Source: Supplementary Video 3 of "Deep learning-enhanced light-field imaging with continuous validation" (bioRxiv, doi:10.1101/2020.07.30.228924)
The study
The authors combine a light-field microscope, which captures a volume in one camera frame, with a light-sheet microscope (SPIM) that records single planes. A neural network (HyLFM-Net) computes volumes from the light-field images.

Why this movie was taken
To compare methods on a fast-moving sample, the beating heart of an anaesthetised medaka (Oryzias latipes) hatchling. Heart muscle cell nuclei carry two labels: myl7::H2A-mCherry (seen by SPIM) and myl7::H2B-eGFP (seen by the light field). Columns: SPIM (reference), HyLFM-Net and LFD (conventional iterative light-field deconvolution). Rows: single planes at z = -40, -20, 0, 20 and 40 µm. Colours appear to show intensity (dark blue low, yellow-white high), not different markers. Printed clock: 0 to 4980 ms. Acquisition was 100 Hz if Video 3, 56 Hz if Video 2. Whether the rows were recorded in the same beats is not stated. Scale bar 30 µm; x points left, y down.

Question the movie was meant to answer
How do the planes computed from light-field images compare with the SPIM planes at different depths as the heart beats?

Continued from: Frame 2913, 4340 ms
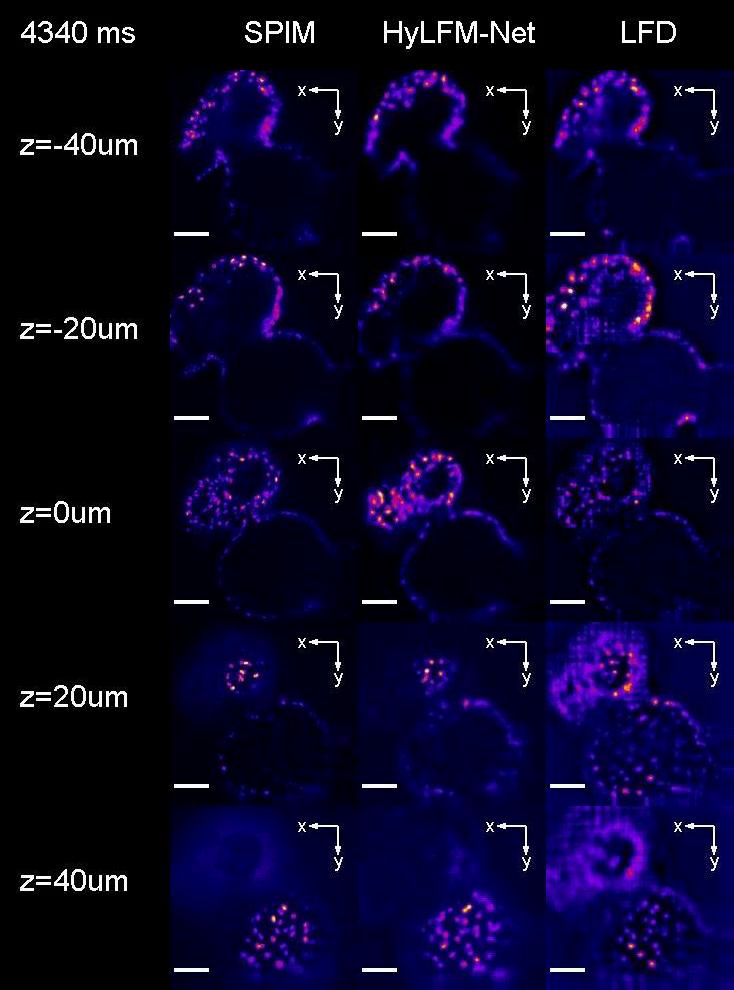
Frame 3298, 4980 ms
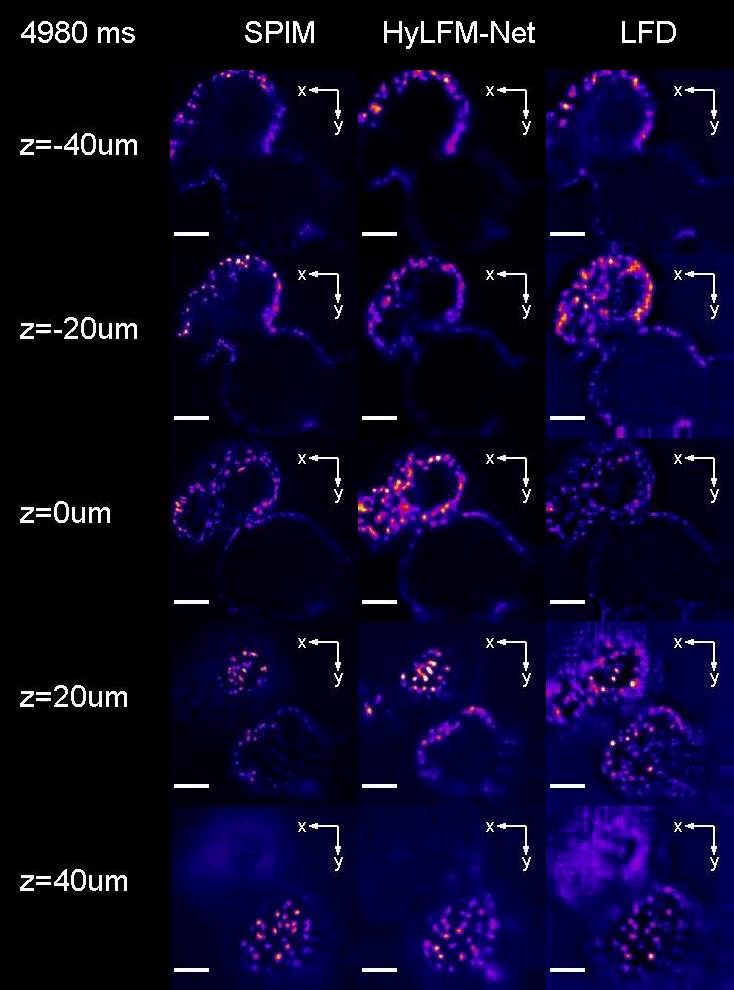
The heart ends the clip partway through ventricular filling at z = 0. After the latest ejection, the ventricular nuclei are spreading around a widening lumen, while the atrium is still round and has not yet contracted. This differs from 4340 ms only because about one and a half beats have passed; 4540 and 4980 ms nearly match, again about 440 ms apart.

In the last full beat at z = 0, the atrium is smallest near 4680 ms and round again by 4760, while the ventricle shortens from about 4680 to its smallest size, reached near 4820 and held until about 4920. This supports atrial refilling during ejection. Shortening ventricular muscle may help by pulling on the canal, although venous inflow and atrial relaxation could suffice.

The -20 µm atrium, smallest near 4870 ms, has re-expanded as its ventricle compacts, so separate row timing persists. HyLFM-Net again falsely closes the ventricle there, where SPIM shows a gap, and its 20 µm cap is bright while enlarged: both errors still follow each row's phase.

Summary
The medaka heart works as two muscular chambers in series, seen here through cardiomyocyte nuclei. The probable atrium has a thin wall of widely spaced nuclei, and the probable ventricle is more crowded. The clip plays about 11 beats quickly, then replays the same beats slowly; the period is steady near 440 ms (about 2.3 beats per second).

In the z = 0 replay, ventricular nuclei stay crowded until about 500 ms and spread until about 680, while the atrium at first narrows only slightly. The atrium then draws in sharply and is smallest near 720 ms; the ventricle shortens from about 700 ms. The last full beat repeats this: the atrium is smallest near 4680 ms, round again by 4760, and the ventricle smallest from about 4820 to 4920. Emptying takes about 160 ms, the compact pause about 100 ms and filling a little under 200 ms.

Nuclei return to nearly the same places each beat, so myocytes shorten and re-lengthen without visible rearrangement. The planes show different beat phases at one clock time, and their mean periods differ slightly (about 445 ms at -40 and -20 µm, 440 at 0, 434 at 20 and 40), so their offsets drift by more than 100 ms over ten beats. They were almost certainly recorded separately and cannot be stacked into one instantaneous heart.

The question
The movie answers this partly. HyLFM-Net follows chamber shape and phase at all five depths, with less haze than LFD. On displayed brightness its pattern correlates with SPIM at about 0.7-0.8 in every plane. LFD scores about the same from -40 to 0 µm (0.73-0.84) and clearly lower at 20 and 40 µm (0.58 and 0.64), so the network's visible advantage is mainly at those two depths. HyLFM-Net's errors recur with heart shape: it closes the ventricle near the canal at -20 µm (3300, 4980 ms), and at 20 µm dims the small ventricular cap (820, 3470 ms), which is bright when enlarged (4980 ms). LFD also follows the beat and resolves many atrial nuclei at 40 µm, but fills the ventricular lumen with extra nuclei at -20 µm, adds ventricular haze at 20 and 40 µm and extra nuclei within the atrial outline at 20 µm, and renders z = 0 dim and grainy. The 10 ms clock steps fit the 100 Hz acquisition. The comparison rests on display brightness, uses two different labels, and shows one very repetitive heart, so accuracy for single nuclei or irregular beats is untested.

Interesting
1. The ventricle widens before the atrium squeezes (about 500-640 ms; 4040-4160 ms at z = 0). Relaxation and recoil may draw blood in early. Confidence is fairly good: wall sliding through one plane could mimic this, but whole-volume projections in the study's 40 Hz movie show the same order. Adult zebrafish instead fill the ventricle mainly during atrial contraction, judged by inflow velocity (PMC5278526), and wall motion does not report flow. Imaging labelled blood cells, or blocking atrial contraction, would test how much blood enters early.

2. The atrium re-expands while the ventricle shortens (4680-4820 ms at z = 0). Ventricular shortening may pull on the canal and help fill the atrium. The overlap is secure, the cause a guess. Tracking canal displacement and venous inflow, and comparing beats with ventricular contraction blocked, would separate pull from atrial relaxation.

3. Within each plane, beat intervals vary by only a few milliseconds, near the limit of the 10 ms sampling. The beats are not looped copies, because nuclei never return to exactly the same positions. In medaka, heart-rate variability is nearly absent before hatching and grows over the following month, and anaesthesia suppresses it in adults (PMC9803310), so immature nerve control, anaesthesia or both could explain the steadiness. Five seconds is too short to see slow variation; longer recordings at different anaesthetic doses and with autonomic blockers would separate them.

